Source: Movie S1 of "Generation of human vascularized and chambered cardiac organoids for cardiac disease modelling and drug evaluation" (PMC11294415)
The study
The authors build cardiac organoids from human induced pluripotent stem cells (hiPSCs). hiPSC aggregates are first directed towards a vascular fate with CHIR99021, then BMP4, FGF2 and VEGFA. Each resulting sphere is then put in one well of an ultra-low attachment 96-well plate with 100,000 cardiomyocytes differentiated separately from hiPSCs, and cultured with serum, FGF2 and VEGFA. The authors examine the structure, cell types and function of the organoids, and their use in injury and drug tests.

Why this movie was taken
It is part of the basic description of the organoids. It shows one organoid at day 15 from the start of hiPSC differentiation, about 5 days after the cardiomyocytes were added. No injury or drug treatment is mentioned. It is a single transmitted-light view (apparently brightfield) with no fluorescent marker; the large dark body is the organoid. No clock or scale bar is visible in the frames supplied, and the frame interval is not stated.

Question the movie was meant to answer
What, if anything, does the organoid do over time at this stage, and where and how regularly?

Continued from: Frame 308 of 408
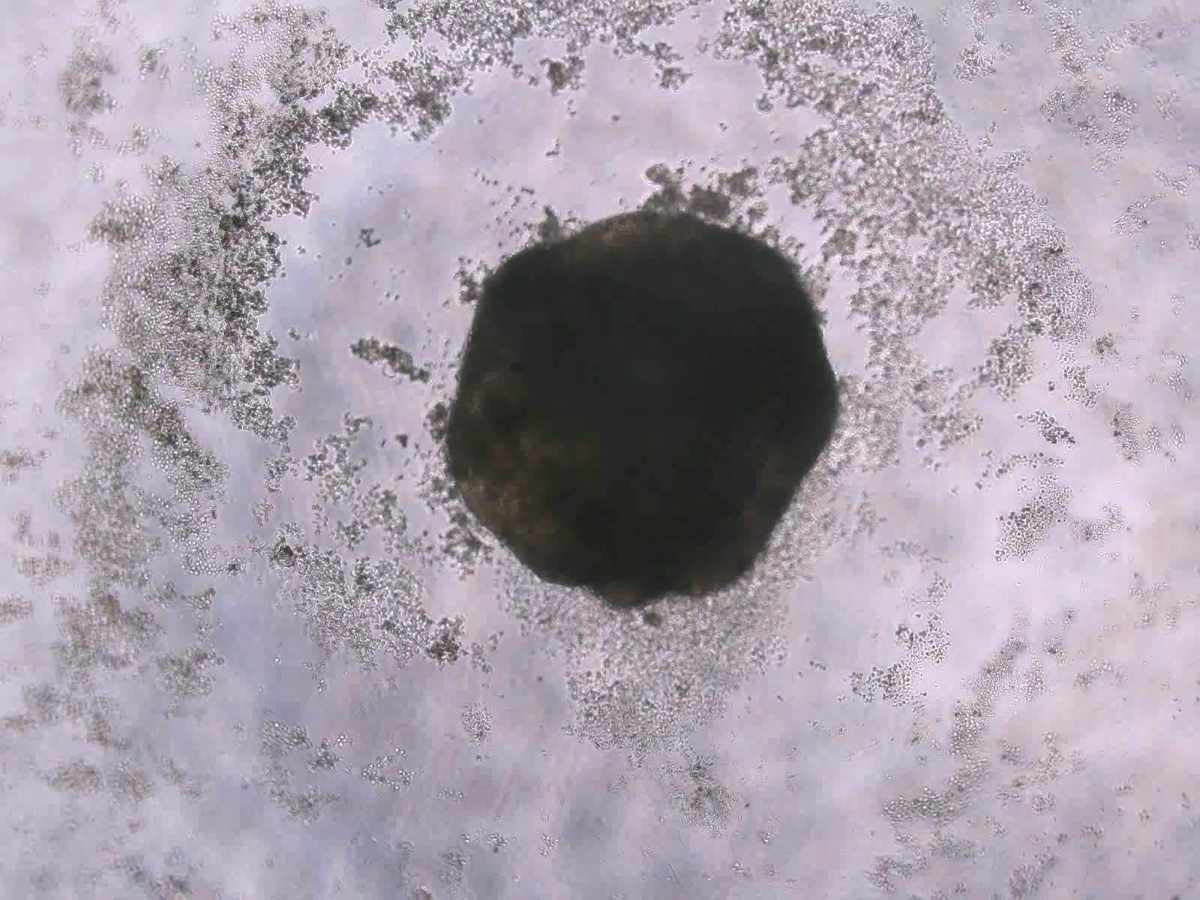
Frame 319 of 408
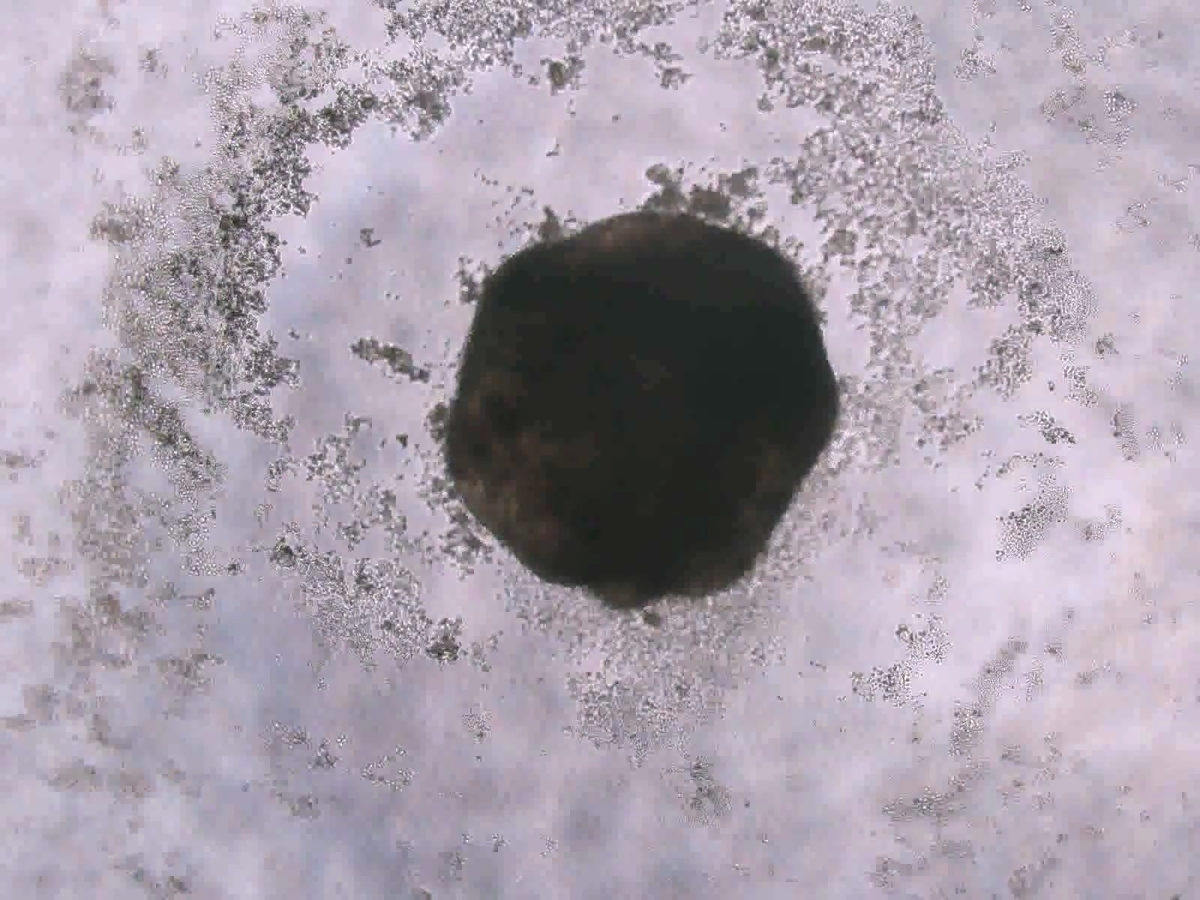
The organoid finishes relaxing and re-enters diastole. The small remaining inward offset of the bulged edge disappears over this interval, while the angular corner, the flank beside it and the attached clumps hold their resting positions. The redrawing of the core and loose cells at the last moment is compression.

The resting outline is again the one seen before the contraction, so six beats have produced no progressive compaction or spreading that this view can detect. At frame 319 about 22 frames have passed since the last peak, well short of any interval between beats so far, so stillness here is the normal pause of a slowly pacing tissue.

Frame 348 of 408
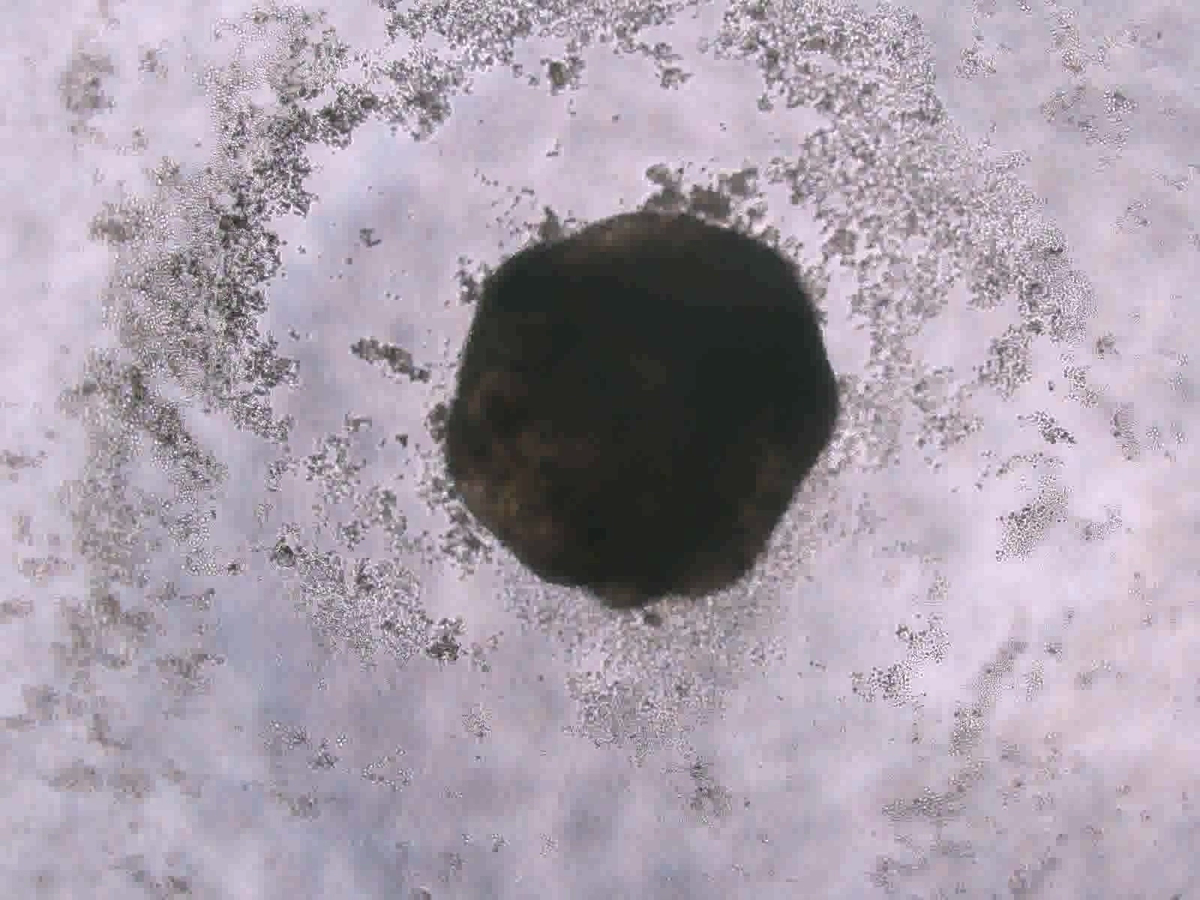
The organoid stays in diastole throughout this interval. Its angular corner, lower flank and bulge hold their resting positions to frame 348, and the clumps against its surface are not tugged. By then about 51 frames have passed since the sixth peak, so a new beat is due if the rhythm continues.

The loose cells and clumps outside also show no twitching or drift of their own. If some are unincorporated cardiomyocytes, they are not contracting visibly, though many may be dead or shed and single-cell shortening would be hard to resolve here. The visible beating therefore belongs to the tissue: cells that joined it contract together, whereas those left outside add nothing detectable.

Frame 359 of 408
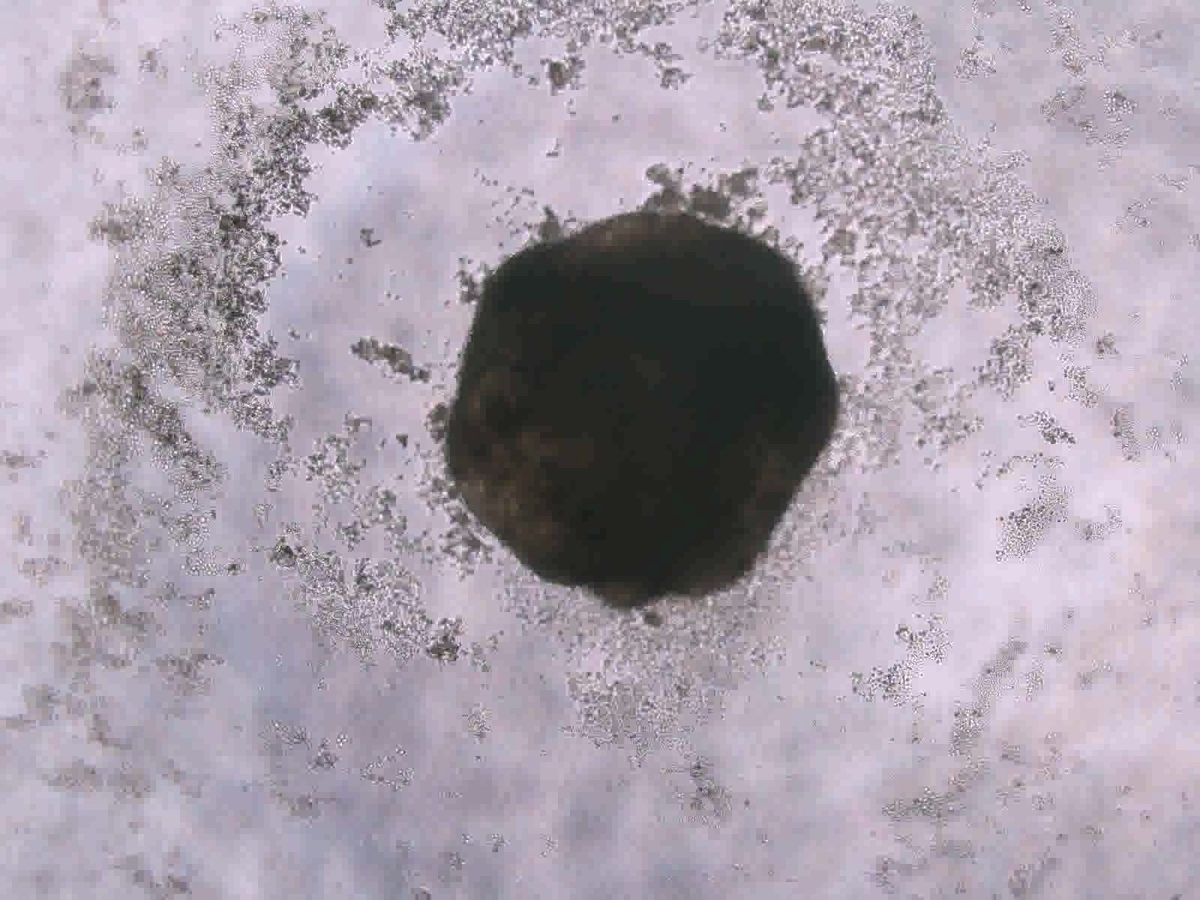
The organoid contracts for a seventh time. By frame 349 the bulged edge and the flank beside the angular corner have already moved inward, the bulged edge is furthest in near frame 353, and by frame 359 it is more than half relaxed. The small clump beneath the bulge is drawn the same way but only about a quarter as far as the most mobile part of the edge, so the narrow gap between them opens slightly during the pull. It is therefore probably linked to the tissue loosely, by contact or strands of matrix.

The peak comes about 56 frames after the sixth. Seven contractions of similar size, each moving the same edges in the same sense, point to repeated recruitment of one connected set of cardiomyocytes. Electrical coupling is the likely explanation, but the movie shows only its mechanical consequence; calcium or voltage imaging would be needed to follow the spread of excitation.

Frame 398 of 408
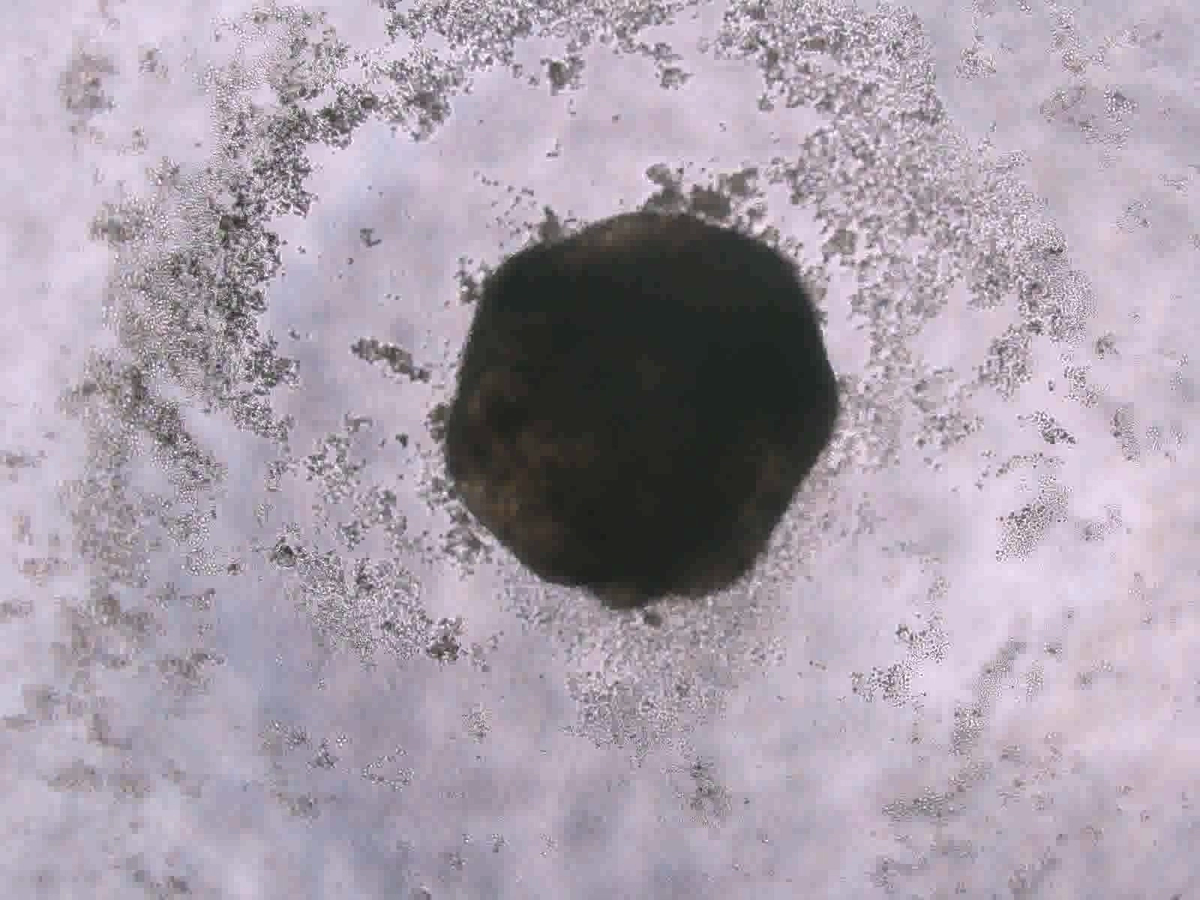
The organoid completes relaxation from its seventh beat and then rests to the end of this interval. The bulged edge creeps back over roughly the first ten to twenty frames; afterwards the angular corner, lower flank, bulge and attached clumps stay in their resting places.

Across nearly 400 frames the tissue has contracted seven times, with peaks near frames 24, 74, 123, 185, 238, 297 and 353. The intervals run from about 49 to 62 frames and average about 55, or roughly 1.8 seconds and 33 beats per minute if playback is near 30 frames per second. Cardiac spheroids made from other hiPSC-cardiomyocytes have been reported to beat faster, around 2 Hz at 10 days and 1 Hz at 30 days at 37 °C, with wide variation between cell sources (PMC7033479). The slower rate here could reflect the cell source, cooling or the assumed playback speed. At frame 398 the last peak is 45 frames back, so the present stillness is ordinary diastole.

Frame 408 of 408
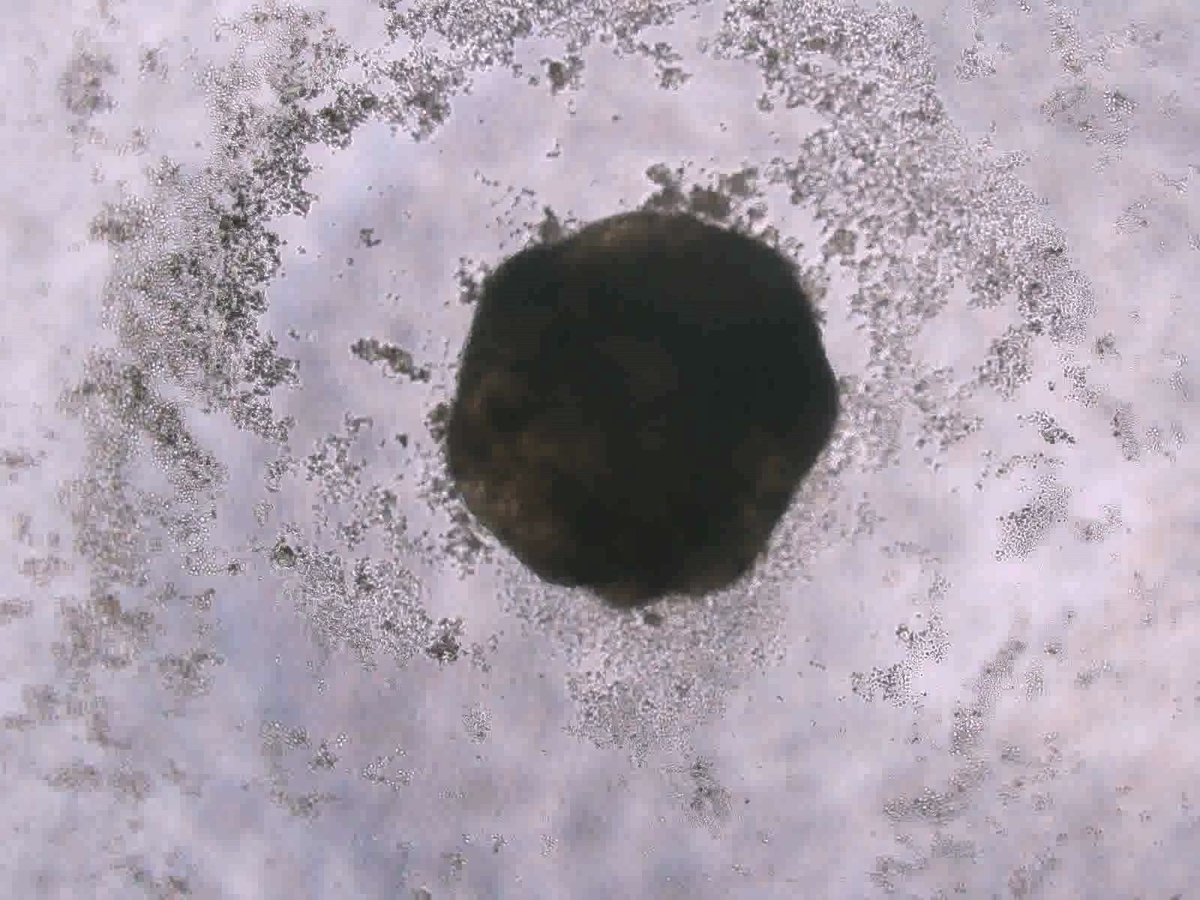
The organoid starts an eighth contraction as the movie ends. It rests until about frame 406; at frame 408 the flank beside the angular corner and the bulged edge have begun to move inward and the edge opposite the bulge has begun to move outward, in the same pattern as the earlier beats. The peak and relaxation are not recorded. The onset comes about 58 frames after the seventh, within the range already seen, so pacing continues to the last frame.

The tissue therefore beats spontaneously and fairly regularly, with seven complete cycles and the start of another. Each beat is small, about one percent of the diameter at the most mobile edge, and most of each cycle is spent at rest or in slow late relaxation. A repeated, shared movement makes coupling between the contracting cells likely, but the pacemaking site stays hidden: the flank beside the corner tends to peak a frame or two before the bulged edge, which is too little to map a wave in compressed video.

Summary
The organoid joins a vascular-directed sphere to cardiomyocytes added about five days earlier, and it beats. Seven complete contractions peak near frames 24, 74, 123, 185, 238, 297 and 353, and an eighth is starting at frame 408. Each time, the edge carrying the blunt bulge is pulled inward by about one percent of the tissue diameter at its most mobile point, the steep flank beside the angular corner by about half a percent, and the flank facing the elongated loose clump by less. The clump-bearing edge opposite the bulge is pushed slightly outward, so the silhouette shrinks by only about half a percent. The pull takes a few frames, the return is half complete within roughly four to seven frames of the peak, and a slow tail lasts ten to twenty more. Between beats the outline is still and returns to the same shape. The loose cells around it do not move. This is the time course expected when a spontaneously depolarising group excites coupled neighbours, calcium release shortens sarcomeres, and calcium is then pumped back; the movie shows only the mechanical result.

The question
What the organoid does: it contracts spontaneously and relaxes fully, while keeping its overall shape, with no visible spreading, compaction or detachment. Where: the movement involves much of the margin at nearly the same time but unevenly, strongest at the bulged edge and clear on the flank beside the angular corner. How regularly: peaks are about 50, 49, 62, 53, 59 and 56 frames apart, averaging about 55, so the rhythm is regular with modest variation, and the size of the beats is steady. If playback is near 30 frames per second, that is about 1.8 seconds, or 33 beats per minute; no clock confirms this. The same pattern in every beat, with no out-of-step twitches of the margin, makes a common trigger and electrical coupling likely but does not prove them. Compression updates the edge in steps and redraws the dark core, so timing is good to a few frames and the pacemaking site and any activity in the core remain unknown.

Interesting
Many single cells and clumps remain outside the organoid, with a sparsely populated zone separating much of it from them, and none twitch visibly. Incorporation was probably incomplete, or cells were shed; the zone could reflect recruitment of nearby cells or just settling in the well. I am sure of the pattern, not its cause. Viability and troponin staining, plus tracking labelled cardiomyocytes from the day of mixing, would test this.

The beat is lopsided: the bulged side moves in while the opposite side moves out. Cardiomyocytes may be concentrated on one side, or the whole tissue may shift or change shape as it shortens on a non-adhesive surface. The lopsidedness is clear, its cause a guess. Sectioning with troponin and endothelial markers, matched to a motion map of the same organoid, would help.

The flank beside the corner tends to peak a frame or two before the bulged edge and relaxes sooner, and the bulged edge has a slow tail. Excitation could start near that flank, or the two regions could differ in calcium removal or stiffness. My confidence is low because of compression. High-speed calcium or voltage imaging with simultaneous edge tracking would decide, and a myosin inhibitor would show which movement depends on contraction.

